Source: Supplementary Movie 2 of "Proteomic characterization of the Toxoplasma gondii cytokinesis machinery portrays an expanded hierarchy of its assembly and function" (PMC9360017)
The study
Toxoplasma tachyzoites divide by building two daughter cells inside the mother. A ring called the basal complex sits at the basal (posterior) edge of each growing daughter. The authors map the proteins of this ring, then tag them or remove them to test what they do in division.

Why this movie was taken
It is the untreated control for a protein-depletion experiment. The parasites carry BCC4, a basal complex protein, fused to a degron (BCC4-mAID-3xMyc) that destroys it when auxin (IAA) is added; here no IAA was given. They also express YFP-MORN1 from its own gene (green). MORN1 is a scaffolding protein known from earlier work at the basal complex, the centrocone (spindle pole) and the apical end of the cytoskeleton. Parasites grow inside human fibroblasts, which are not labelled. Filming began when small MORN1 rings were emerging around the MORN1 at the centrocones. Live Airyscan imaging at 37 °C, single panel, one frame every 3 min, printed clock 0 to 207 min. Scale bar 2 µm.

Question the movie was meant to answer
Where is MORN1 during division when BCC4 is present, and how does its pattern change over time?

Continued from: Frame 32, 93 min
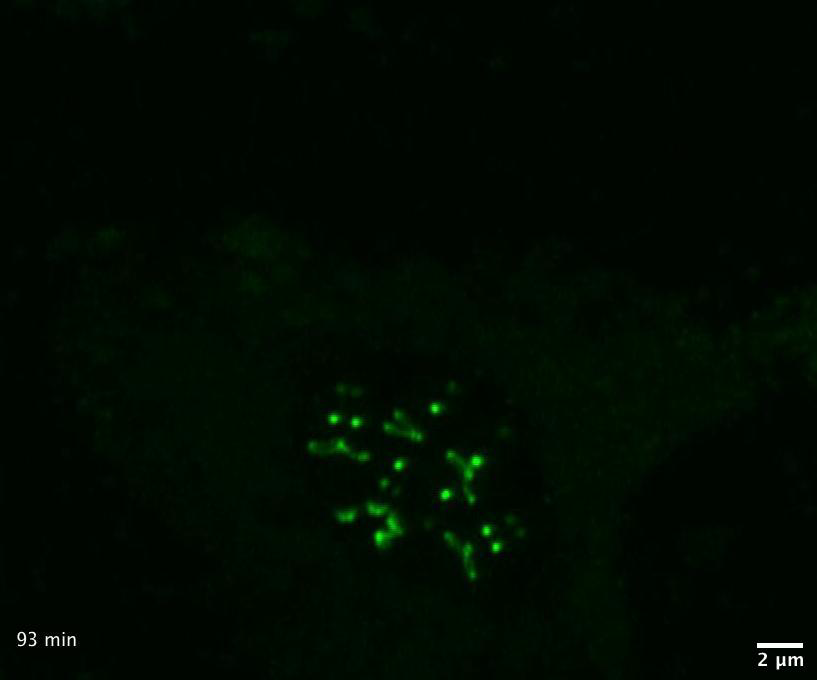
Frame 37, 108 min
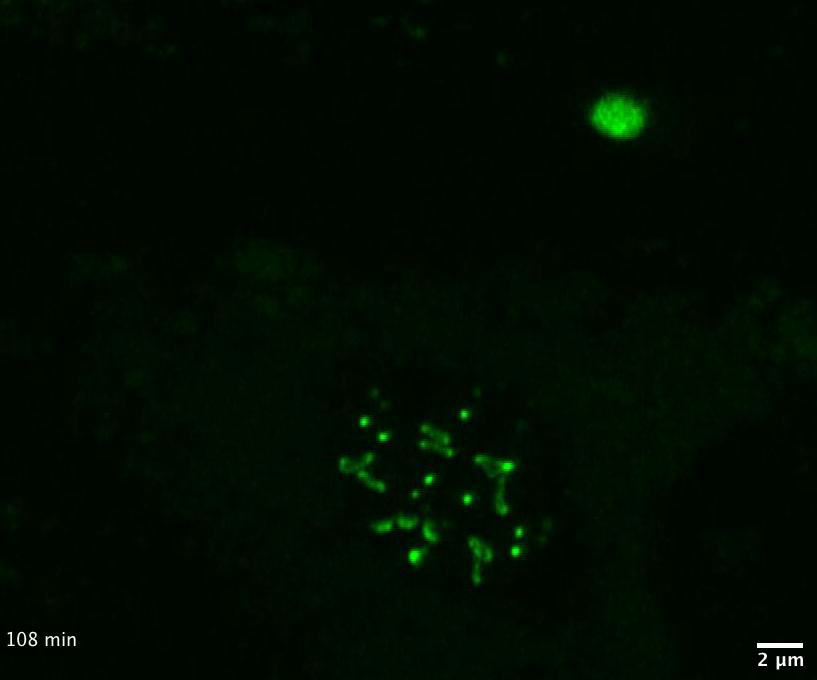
The daughters are still elongating with their bases open, and each bud now clearly carries its own basal complex. In the upper-middle mother, the paired MORN1 rings first overlapped as one bar, then resolved into two parallel bars about 0.6 µm apart, as expected for sister rings seen edge-on with their bases facing. The leftmost sisters' rings also swung apart, then met again as the buds rocked, so contact does not mean they are fused. Ring spans of roughly 1.2 to 1.6 µm show no sustained narrowing, so constriction is not yet evident.

The upper-middle poles have moved only from about 2.9 to 3.3 µm apart, with the apical spots near 5.2 to 5.3 µm; separation has slowed, or the buds are tilting. One upper-right centrocone still overlaps its ring, so that growing edge has not clearly passed its pole.

The mothers' four basal complexes persist, more spread out. A large, bright body outside the vacuole appears in this frame only, without MORN1-like structure, so it is not evidence of parasite release.

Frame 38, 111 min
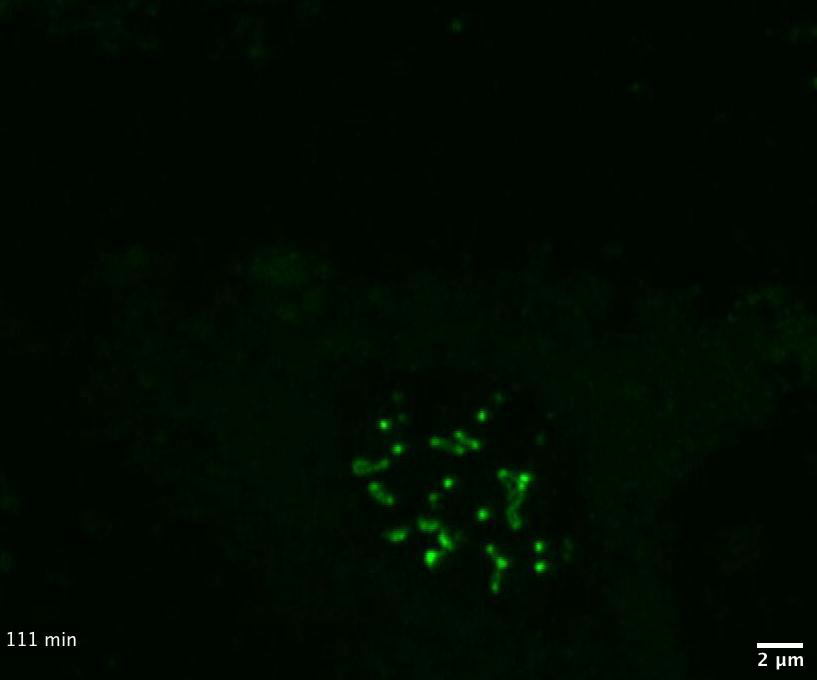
The daughters remain in elongation with open bases, and the clearest change is in the leftmost mother. Its two MORN1 rings, joined at 108 min, have parted by about half a micrometre, each still lined up behind its own centrocone and apical spot. That supports two independent basal complexes that touch only as the buds rock.

In the two side-by-side pairs, the apical spots now lie about 3.2 to 3.5 µm from the rings, much as at 108 min but well up from 2 to 2.3 µm at 78 min. Slow scaffold growth fits that longer trend, whereas no lengthening can be resolved in 3 min. The upper-middle poles hold at 3.3 µm and its apical spots at 5.3 µm, supporting slowed separation, while its rings have slid along each other and now touch. The lower-right rings look slimmer, but they have turned closer to edge-on, so constriction is not shown.

The mothers' four basal complexes persist. The bright body outside the vacuole has gone, leaving the parasites unaffected.

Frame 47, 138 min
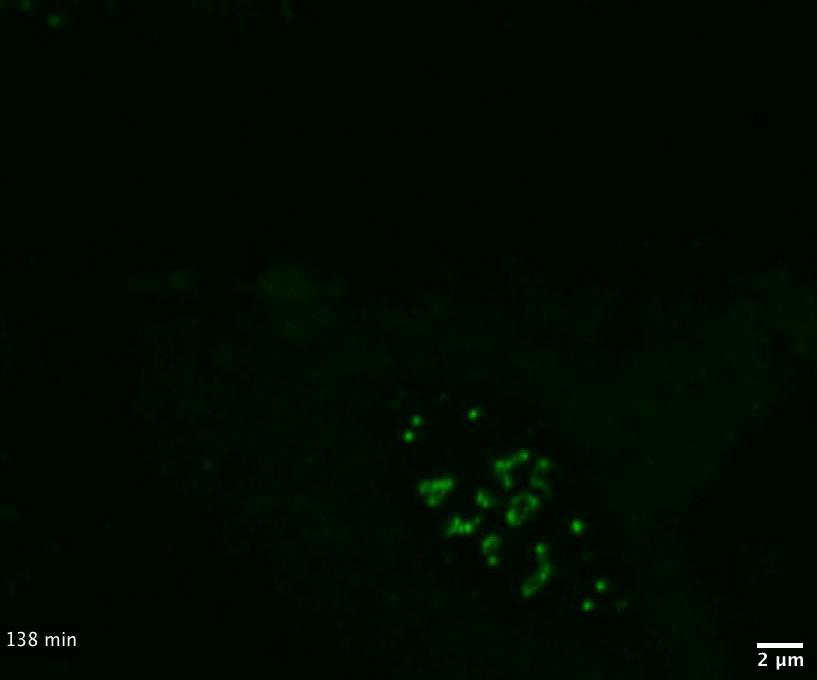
The daughters have entered a phase of clear lengthening with their bases still open. In both side-by-side pairs, the gap from centrocones to basal complexes has grown from about 2 to 2.7–2.9 µm, mostly by about 129 min in the leftmost mother. The faint apical spots now lie about 4 µm from the rings, up from 3.2–3.5. Since the scaffold is lengthening on both sides of the vacuole, tilt alone is unlikely; each bud is probably enclosing more of its nucleus and cytoplasm.

The upper-right centrocone that overlapped its ring at 108 min is now clear of the nearest ring's edge by about 1.5 µm, which suggests that this growing edge has passed its pole too. The upper-right and lower-right rings have turned to show open outlines about 1.5 µm across, so constriction is not general. The upper-middle sisters differ: their rings, seen edge-on, shortened from about 1.5 µm at 108 min to 1.1–1.3 µm between 120 and 135 min. That could be the first narrowing of a base, although the imaging plane may have cut them off-centre.

The mothers' basal complexes remain, crowded with the inner centrocones and looking smaller and fainter. Early disassembly is possible, but overall dimming and changed focus could do the same.

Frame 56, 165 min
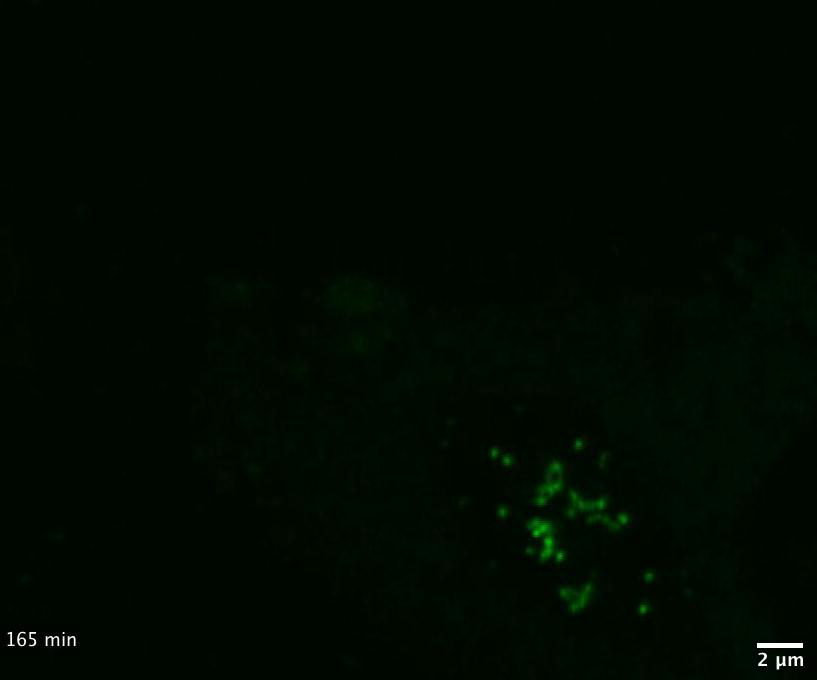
The daughters seem to have moved from rapid lengthening to a slower phase, with their basal complexes still not closed. In the side-by-side pairs, the gap from centrocones to rings is about 2.5 µm in the leftmost mother and 3.0 µm in the lower-right, against 2.7–2.9 µm before. The leftmost pair also turned, so its shorter gap is better explained by tilt than by shrinkage.

The basal complexes have mainly changed orientation. The upper-right sisters' open loops have turned, one into a thin MORN1 strand nearly 2 µm long from about 141 min and faint now, the other into an arc. The lower-right rings have kept a V shape since about 144 min, with arms 1.3–1.6 µm long, little shorter than the 1.5–1.7 µm outlines before. The leftmost mother still shows an open oval about 1.3 µm long. General closure has therefore not begun.

The outer upper-right centrocone now touches the arc, so whether this growing edge has passed its pole remains unsettled.

MORN1 persists in the central cluster, arguing against complete disassembly of the mothers' basal complexes, although crowding prevents counting them. A spot now separate from this cluster is probably an inner centrocone.

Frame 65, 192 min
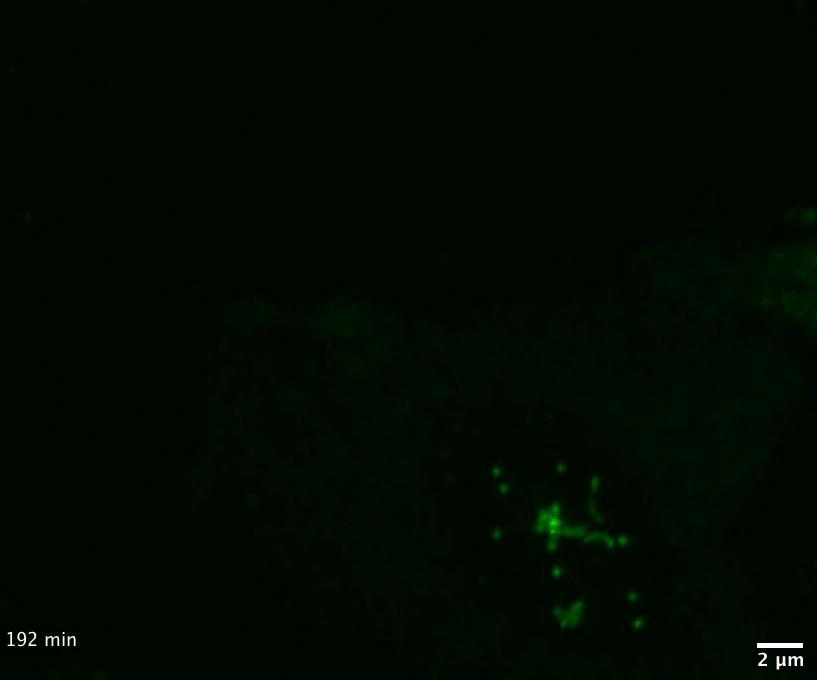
The daughters' bases appear to be gathering toward the mothers' shared posterior region, consistent with late budding. Until 180 min the leftmost mother's MORN1 rings lay apart from the central cluster; by 183 min the two had met, and they stay together as one compact body at 192 min. Basal ends drawn toward a common posterior connection would do this, though so abrupt a step could partly be rolling of the vacuole, and overlap need not mean fusion.

Eight centrocone-like MORN1 foci are now distinct, as expected if all four nuclei supply two daughters each. The two side-by-side pairs keep their poles close; the other four foci stand around the cluster, two of them probably the inner centrocones of the opposite-facing buds.

Constriction is not shown. The leftmost oval filled in before joining the cluster, and the lower-right V has become a clump about 1.6 by 1.1 µm, but tilt or overlap could do both. The thin MORN1 strand, bright again since 174 min and about 2 µm long, is continuous with an upper-right daughter ring that turned edge-on earlier. If so, at least one base remains wide. Gaps from poles to rings remain about 2.6 and 2.9 µm, so lengthening has largely stopped.

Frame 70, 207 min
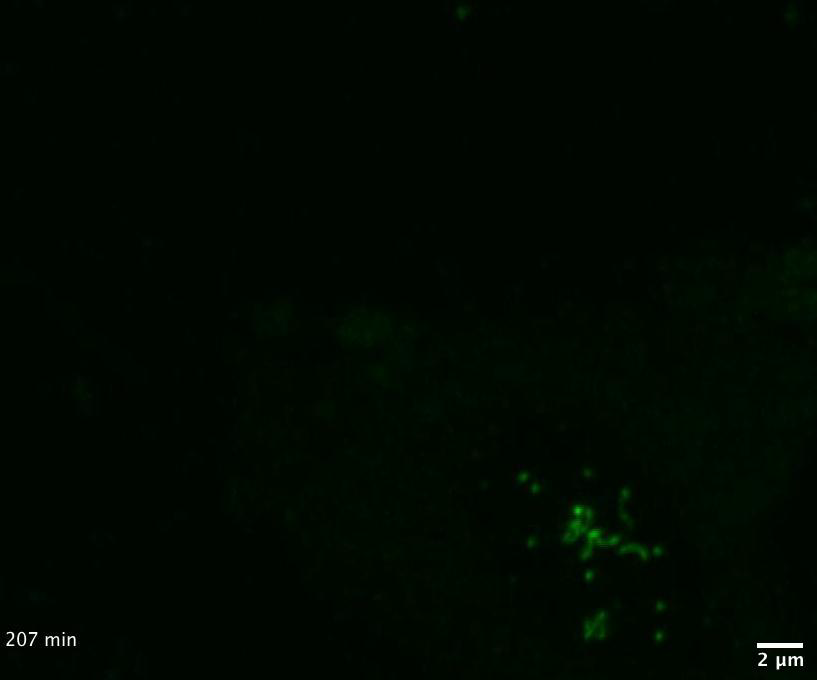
The daughters seem to be holding at a late-budding plateau: no bud lengthens measurably over these 15 min, and their bases are not shown to have closed. Centrocones and rings still lie about 2.8 µm apart in both side-by-side pairs.

The compact MORN1 body where the leftmost rings met the central cluster has loosened. From 201 min a bright focus stands out at its edge, and by 207 min curved, partly open outlines appear within it. The "one compact body" I described at 192 min was therefore at least partly overlap, and filling-in there is weak evidence for constriction. The lower-right clump also shows short separate bars, about 1–1.3 µm long, as two narrowed or tilted rings would. The upper-right strand and arc persist; the strand, probably a daughter's basal complex seen edge-on, is now curved and still about 1.8–2 µm long, which argues that this base has not closed.

MORN1 thus stays at all eight probable centrocones and at basal complexes through elongation with BCC4 present. The film ends before visible daughter separation, and the crowded cluster hides whether the mothers' complexes persist.

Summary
*Toxoplasma* tachyzoites build two daughters inside each mother. Each daughter's scaffold lengthens from its apical end, with a MORN1-containing basal complex at its growing edge, and takes in half of a nucleus dividing inside its envelope. In one vacuole, four mothers did this nearly together. At 0 min each had one centrocone focus with small rings about 1 µm across. Paired spindle poles resolved at different times, from 18 min in the upper-middle mother to about 66 min in the lower-right. Faint probable apical spots appeared beside two bud pairs by 30 min and near all four by 54 min, when rings had widened modestly, to about 1.5 µm. By 78 min the rings had passed the centrocones in the side-by-side pairs, where the gap grew from about 0.8 to 2.7–2.9 µm by 138 min. Lengthening then largely stopped. By 171 min eight centrocone-like foci were distinct, as expected for eight daughters. From 183 min the leftmost rings met the mothers' posterior cluster. The upper-middle rings may have begun to narrow at 120–135 min, but a probable upper-right ring stayed about 2 µm long edge-on to the end. Neither base closure nor daughter separation was shown by 207 min.

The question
Partly answered. With no IAA given, so with BCC4 presumably present, MORN1 marks the daughters' basal complexes, the centrocones, the mothers' basal complexes and, faintly, probable apical ends, the sites known from other work (PMC5477499). Rings flank one centrocone focus at 0 min. Centrocones pair from 18 min, apical spots show from 30 min, and a wide ring at 54 min. By 111 min each side-by-side bud has its own centrocone and trailing basal ring. Ring outlines stay continuous through elongation, and at 207 min paired centrocones and basal MORN1 persist. In the companion film with IAA, small rings also form, but by about 84 min MORN1 at the growing edges lies mostly in separate spots while centrocones and mothers' complexes remain, which suggests that BCC4 holds the growing ring together. Constriction, final closure and the fate of the mothers' complexes stay unresolved because of tilt, crowding and dimming.

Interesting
1. Sister buds adopt different geometries. Two mothers carry side-by-side buds with poles about 1 µm apart; two carry buds with bases facing and poles up to 3.3 µm apart (63–111 min). Bud direction may set pole spacing through the known centrosome–apical tether (PMC3519896). Moderately sure, since one plane can mislead. Test with 3D imaging of apical, centrosome and nuclear-envelope markers, then disrupt the tether.

2. Centrocones duplicate at different times within one vacuole, resolving over nearly 50 min although budding starts together. Mitosis and budding may be only loosely coupled. Low confidence, because stacked poles look single. Test with 3D imaging of centrosome and kinetochore markers.

3. Two mobile MORN1 spots meet and leave the mothers' basal complexes: one stands apart from 0 min and touches them from 57 min, the other moves among them from 21 min. They could be leftover basal-complex material in the flexible posterior connection known to join parasites in a vacuole (PMC5477499). Their mobility is fairly certain, their identity is not. Test with a residual-body or actin marker, other tagged basal-complex proteins, photobleaching and correlative electron microscopy.

